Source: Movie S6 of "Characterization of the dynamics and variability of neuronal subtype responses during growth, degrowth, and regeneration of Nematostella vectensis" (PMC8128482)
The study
The authors follow identified neuron types in live sea anemones (Nematostella vectensis, NvLWamide-like::mCherry reporter line) during feeding, starvation and regrowth after the body is cut across, and test the animals' behaviour.

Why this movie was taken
It is the before-cutting recording in a poking assay. One animal, not yet bisected, sits in a dish of Nematostella medium without paralytic. Once its tentacles are relaxed, a toothpick is slowly brought in and its tip touches the oral region. The mouth, surrounded by tentacles, marks the oral end. The assay was done three times per animal; which trial this is, and when the touch occurs, are not stated. Single greyscale view, apparently transmitted light; no fluorescent marker is shown. The caption gives 8 s at 3 frames per second; whether this is real time is not stated. No scale bar or clock is visible in the frames supplied.

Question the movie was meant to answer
Does an uncut animal respond to touch at its oral end, and if so, which parts of the body move and how?

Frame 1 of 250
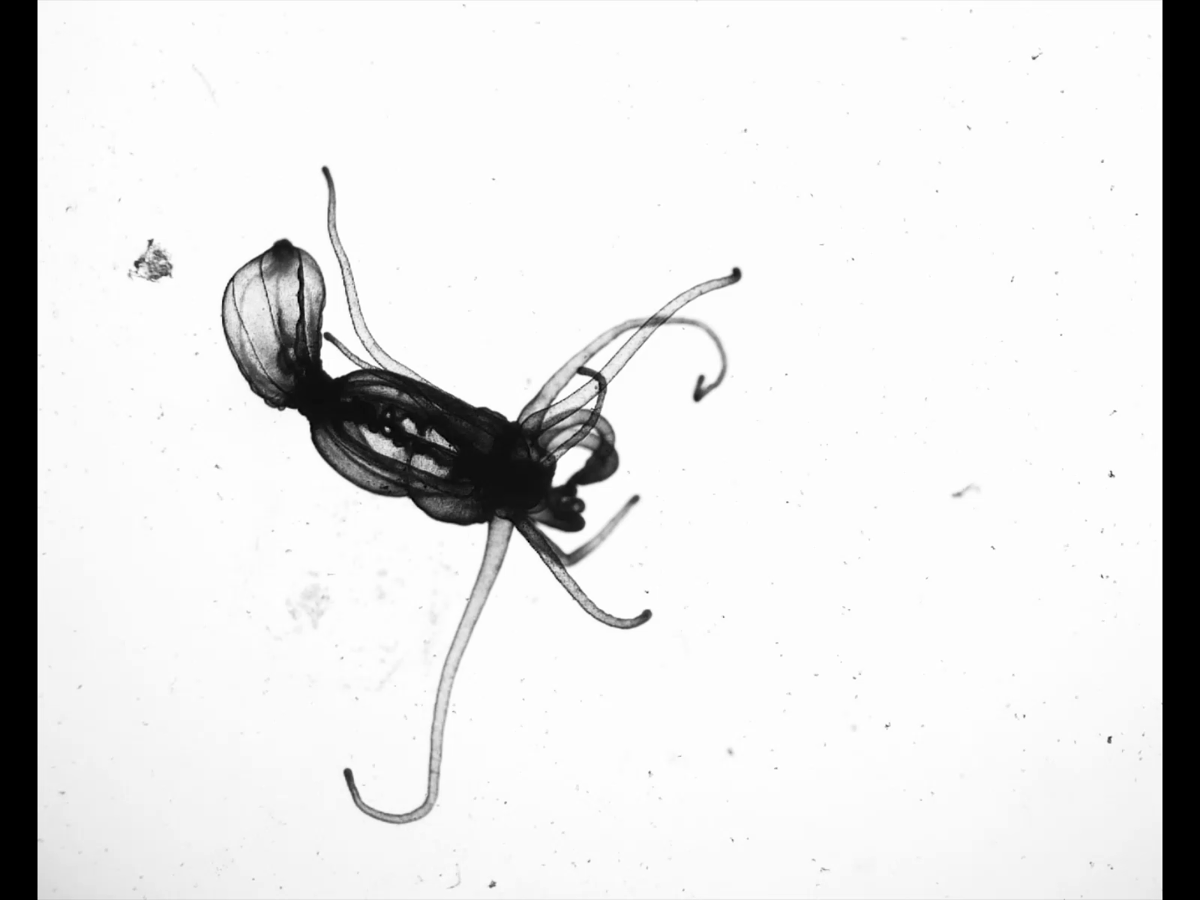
The animal is a sea anemone polyp, a two-layered sac of epithelium around a water-filled gut that serves as its skeleton. In Nematostella generally, ring muscle in the inner layer narrows and lengthens the body, while longitudinal muscles in the mesenteries (the infoldings of the gut wall) shorten it; the tentacles have their own longitudinal muscle in the outer layer (PMC4088927). A nerve net with no brain links sensory cells to these muscles. The experiment asks whether touch at the mouth stays a local tentacle response or spreads through that net to the body column.

At present the polyp is undisturbed, with no toothpick in view. Several tentacles are long, slender and translucent, so their longitudinal muscle is largely relaxed and fluid keeps them filled, although others are bent or bunched beside the mouth. Their dark tips probably reflect dense tissue rich in stinging cells. The mesenteries run as dark lines along the column into a swollen, thin-walled aboral bulb. A tight waist separates bulb from column, which suggests local ring-muscle contraction, possibly part of a spontaneous peristaltic wave; such waves start as a pinch and travel aborally in this species (PMC6825365), but one frame cannot show whether this one travels. A small dark, puckered cap at the aboral pole may be where an earlier wave ended. Relaxed tentacles therefore do not mean a motionless body, and this waist must not be mistaken for a touch response.

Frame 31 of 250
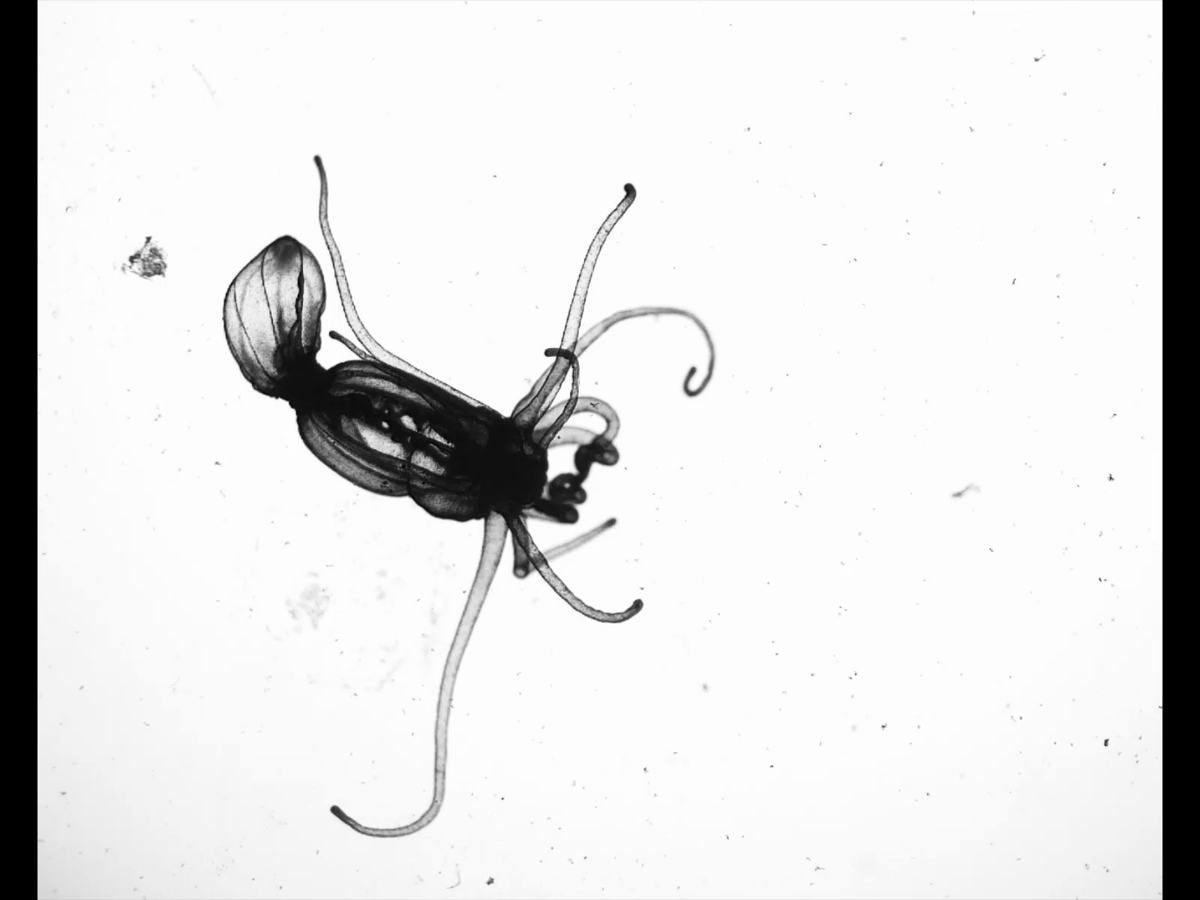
The polyp is still unstimulated, with no toothpick in view, and it is moving its tentacles one at a time. One long tentacle beside the mouth swings steadily toward the aboral side, by roughly 30 degrees, yet keeps about the same length and stays translucent. It is therefore bending rather than retracting, probably because longitudinal muscle cells shorten along one side of its base. Neighbouring tentacles move much less, so water flow alone is an unlikely cause, although some slow drift is present. Such independent motion suggests local activity in the nerve net and sets the baseline: a touch response would have to be faster, or involve shortening.

The waist persists and seems to creep slightly toward the aboral end, as the column bulges behind it and the bulb becomes a little shorter. This modestly supports the earlier idea of a slow peristaltic wave, in which ring muscle contracts in sequence and displaces gut fluid, but the shift is small. The column as a whole does not shorten appreciably.

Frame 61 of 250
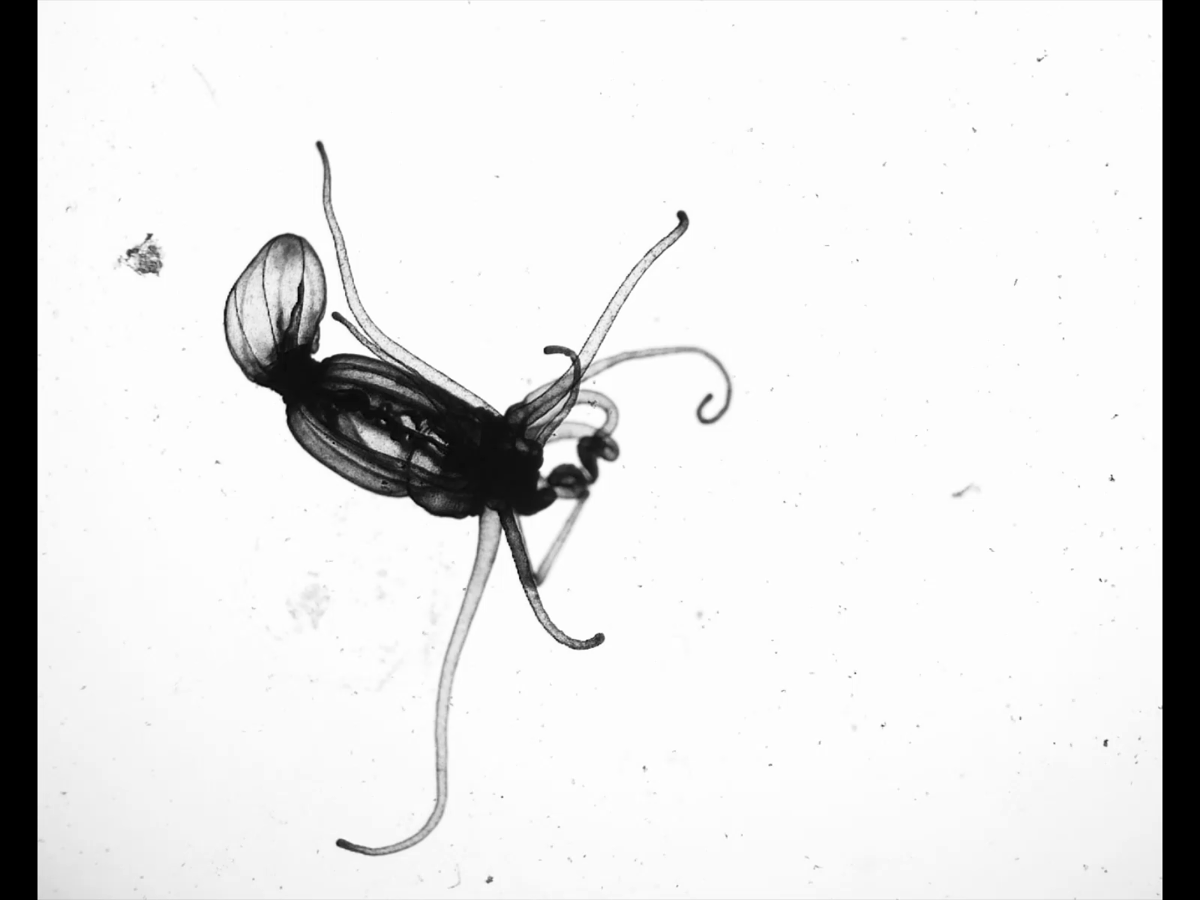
The polyp is still unstimulated, with no toothpick in view, and its tentacles keep moving on their own schedules. Two neighbouring long tentacles on one side of the mouth bend forward, away from the column. Most of that swing comes early and then stops, while a tentacle on the opposite side bends back toward the column mainly at the end. A kinked tentacle beside it turns the other way. This staggered timing, with little drift of nearby particles, argues against a single current and fits separate bouts of one-sided muscle shortening. None of these long tentacles clearly retracts. The late-moving one darkens near its base, but a tentacle passing behind it could explain that.

The waist creeps a little further aborally, the column's aboral shoulder fills out and the bulb shortens slightly, further supporting slow peristalsis. Meanwhile the dark cap at the aboral pole begins to fade and smooth out, as if a contraction left by an earlier wave is relaxing while the next one approaches. The column does not shorten, so nothing yet resembles a whole-body withdrawal.

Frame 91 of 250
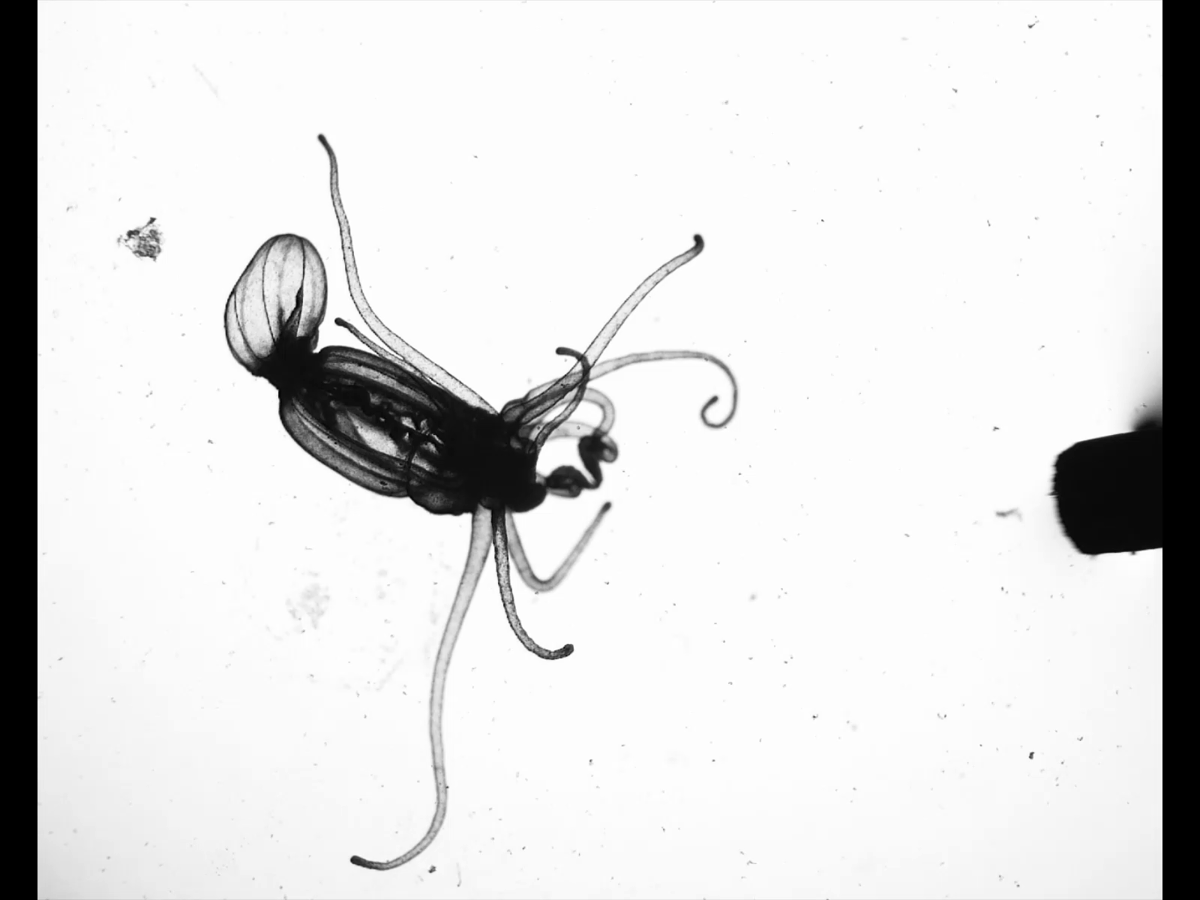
The polyp has not yet been touched and shows no withdrawal. The toothpick comes into view only late in this interval and stops well short of the nearest tentacle, so the mechanosensory cells around the mouth can at most be sensing moving water. That water starts to move before the tool is visible: suspended particles, almost still until then, shift well before its tip appears. The long tentacle on one side of the mouth makes most of its forward bend in that same step, so passive push or a local response to flow is as likely as spontaneous activity. A tentacle across the mouth then swings aborally as the tool arrives, but it barely shortens and the one behind it shifts slightly the other way, so stirred water may move these too.

As the two overlapping tentacles separate, the dark base noted earlier becomes paler, so overlap rather than contraction probably caused it. The waist continues its slight aboral creep and the column keeps its length: ring-muscle activity apparently carries on, without a coordinated longitudinal contraction. The aboral pole loses most of its dark cap and becomes thin and translucent, which fits relaxation after an earlier wave.

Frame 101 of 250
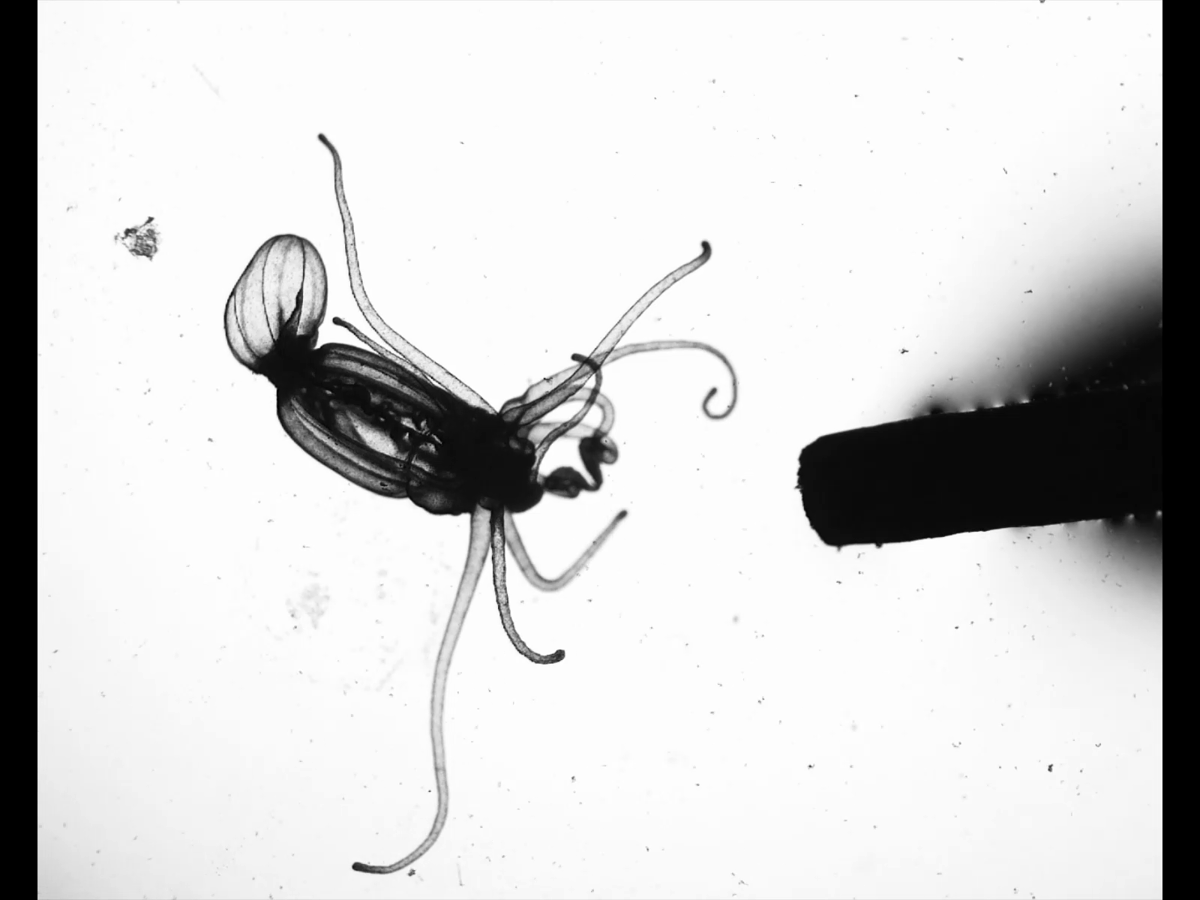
The polyp still makes no withdrawal response, although the toothpick has closed most of the remaining distance and now lies just short of the nearest curled tentacle, with no contact visible. That tentacle keeps its length and loose coil, and the others stay extended and translucent, so moving water and the tool's approach have not triggered their longitudinal muscles to contract strongly. In Nematostella generally, tentacles carry mechanosensory hair cells; here any stimulation they receive apparently stays below the level needed for retraction.

The remaining movements are small bends. On one side of the mouth, a kinked tentacle opens toward the tool while its neighbour's tip turns slightly aborally. These opposite directions argue against one uniform push, but local eddies or independent muscle activity could each explain them.

The column does not shorten, and the waist and aboral bulb hardly change over this short interval. This is a useful pre-contact baseline.

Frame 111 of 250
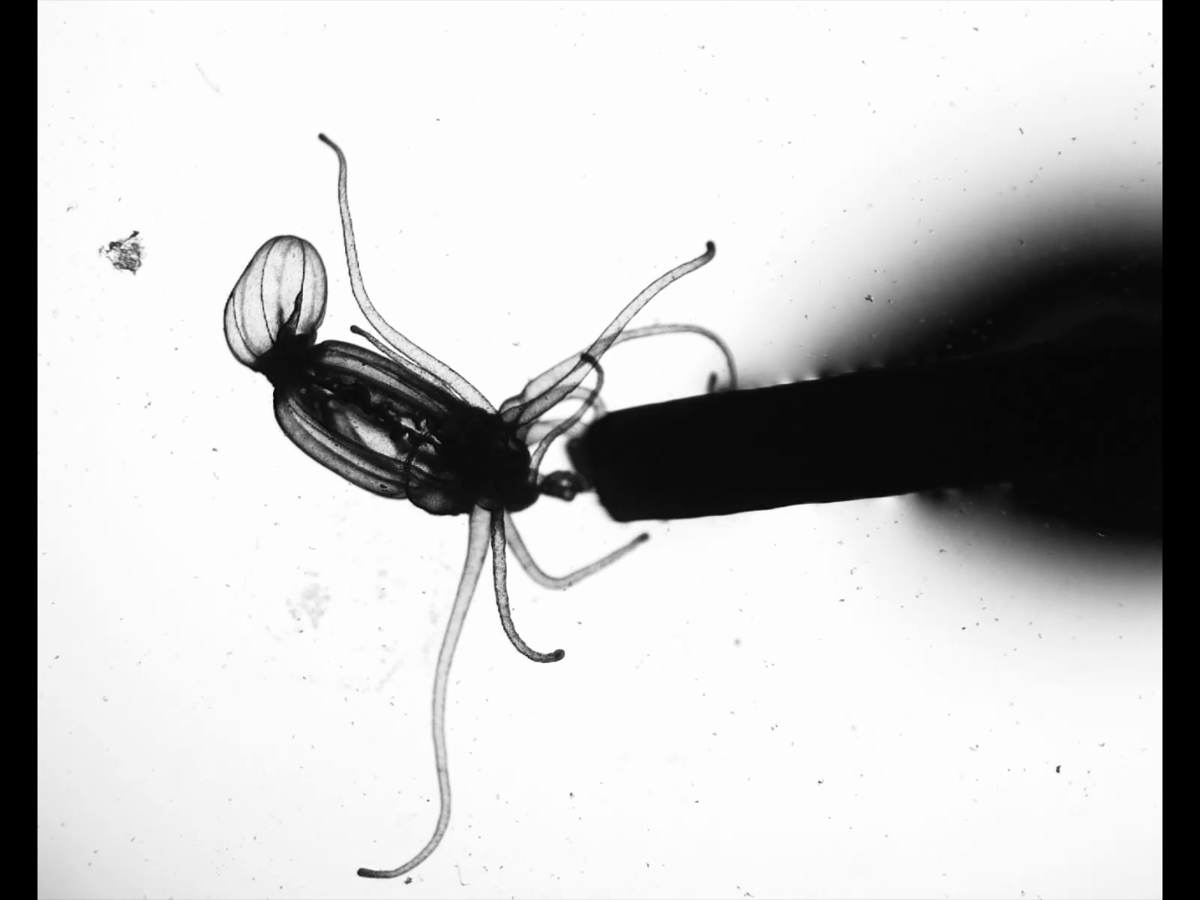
The polyp now has the toothpick tip at its tentacle crown, but it still shows no coordinated withdrawal. The tip overlaps the short, bunched tentacles in front of the mouth and probably touches them, although a flat projection cannot confirm contact, and a small gap to the mouth itself remains. If touch has begun, the sensory cells have not yet driven a visible contraction beyond these hidden tentacles: the long ones stay extended and translucent, and the column keeps its length, so the mesentery longitudinal muscles have not shortened it.

The coiled tentacle shifts slightly sideways as the tool covers part of its coil, and its tip remains visible at the tool's edge, which fits displacement better than retraction. On the other side of the tool, the kinked tentacle opens further, away from the tool's path, perhaps pushed by displaced water. One short tentacle beside the column exposes less length, but bending or slight shortening could explain this. The waist and aboral bulb barely change.

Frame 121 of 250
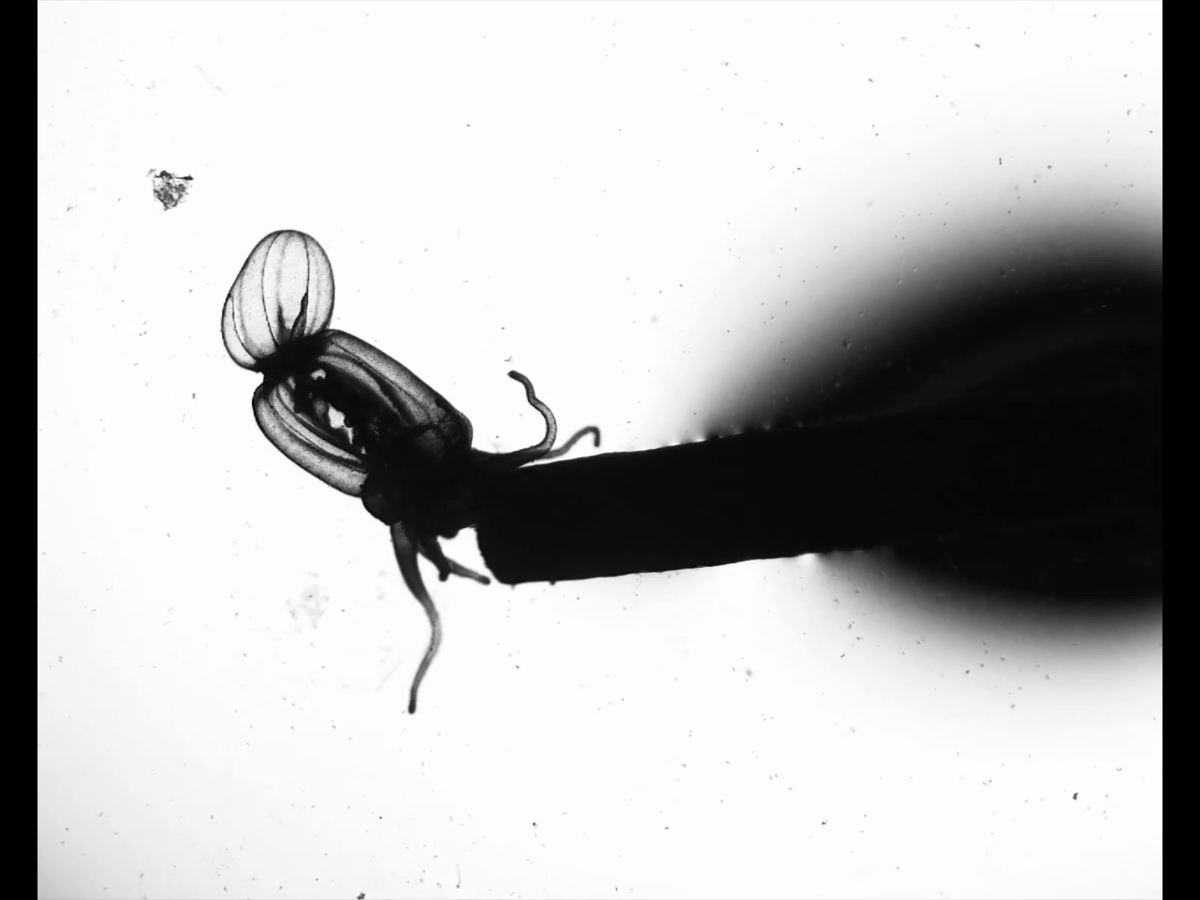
The polyp now withdraws: touch at the oral end has very probably triggered longitudinal muscle contraction around the tentacle crown. The toothpick has advanced onto the mouth region, and tentacles on both sides have shortened between two consecutive pictures, each held for ten frames, so the course of the contraction is not resolved. The longest tentacle, well clear of the tool, loses over half its length and darkens as its tissue becomes more compact. Stirred water could bend it, but would not readily cause this shortening, so the signal has probably spread around the crown through the nerve net. The long tentacle that lay beside the column has also drawn in or moved behind the tool. In Nematostella generally, touch contracts a tentacle locally, and strong or repeated touch also excites the column's longitudinal muscle (PMC8846589).

The column shortens by roughly a tenth: its oral end moves aborally, its aboral part widens and its shoulder presses up against the bulb, closing the short neck between them. That fits mesentery muscle shortening, although the tool may also be pushing the mouth inward. The aboral bulb responds too: it becomes wider, rounder and paler, by about 6 to 10 per cent across its middle, and the dark mesentery strand inside it draws back toward the waist. Fluid displaced from the shortening column has probably been forced through the waist, so the touch reaches the far end of the body at least hydraulically.

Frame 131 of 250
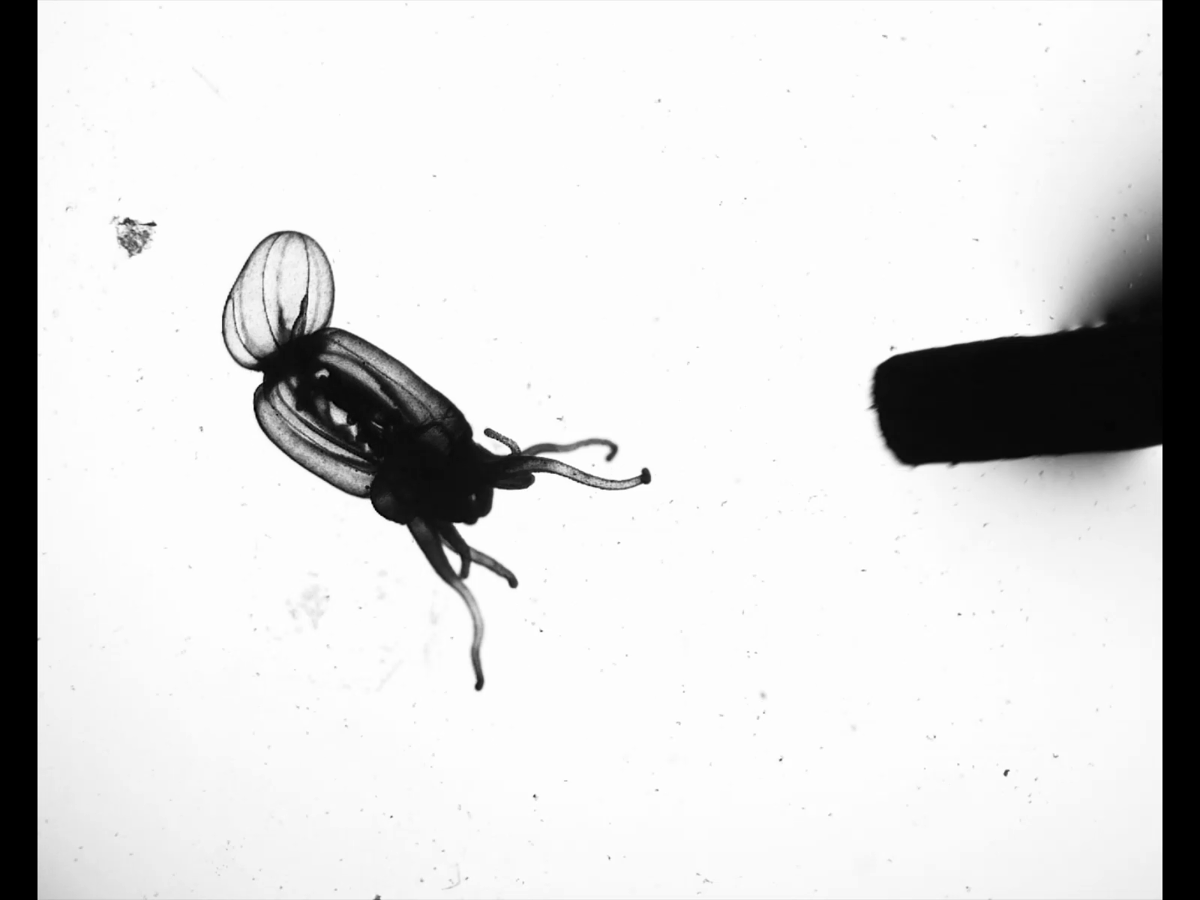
The polyp holds its contraction after the stimulus ends. The toothpick has pulled well clear, yet the column stays about as short as during contact and the tissue around the mouth remains dark and compact, with several stubby tentacles now exposed there. Continued pushing therefore cannot explain the shortened posture. Sustained longitudinal muscle activity probably holds it, although slow elastic recovery of pushed tissue could contribute.

The longer tentacles swing toward the retreating tool from both sides of the mouth. The tentacle that curled beside the tool straightens and points along its exit path, while the longest remaining one turns the same way with little change in length. This shared direction fits drag in the tool's wake better than renewed nerve-driven bending; brief adhesion by stinging cells is possible but not shown.

The aboral bulb also stays rounder, wider and paler than before the touch. It has not emptied back now that the tool is gone, so pressure from the contracted column, rather than a passing push, probably keeps the displaced fluid there. The waist hardly moves. The bulb's own wall shows no sign of contracting; its part in the response looks like passive filling.

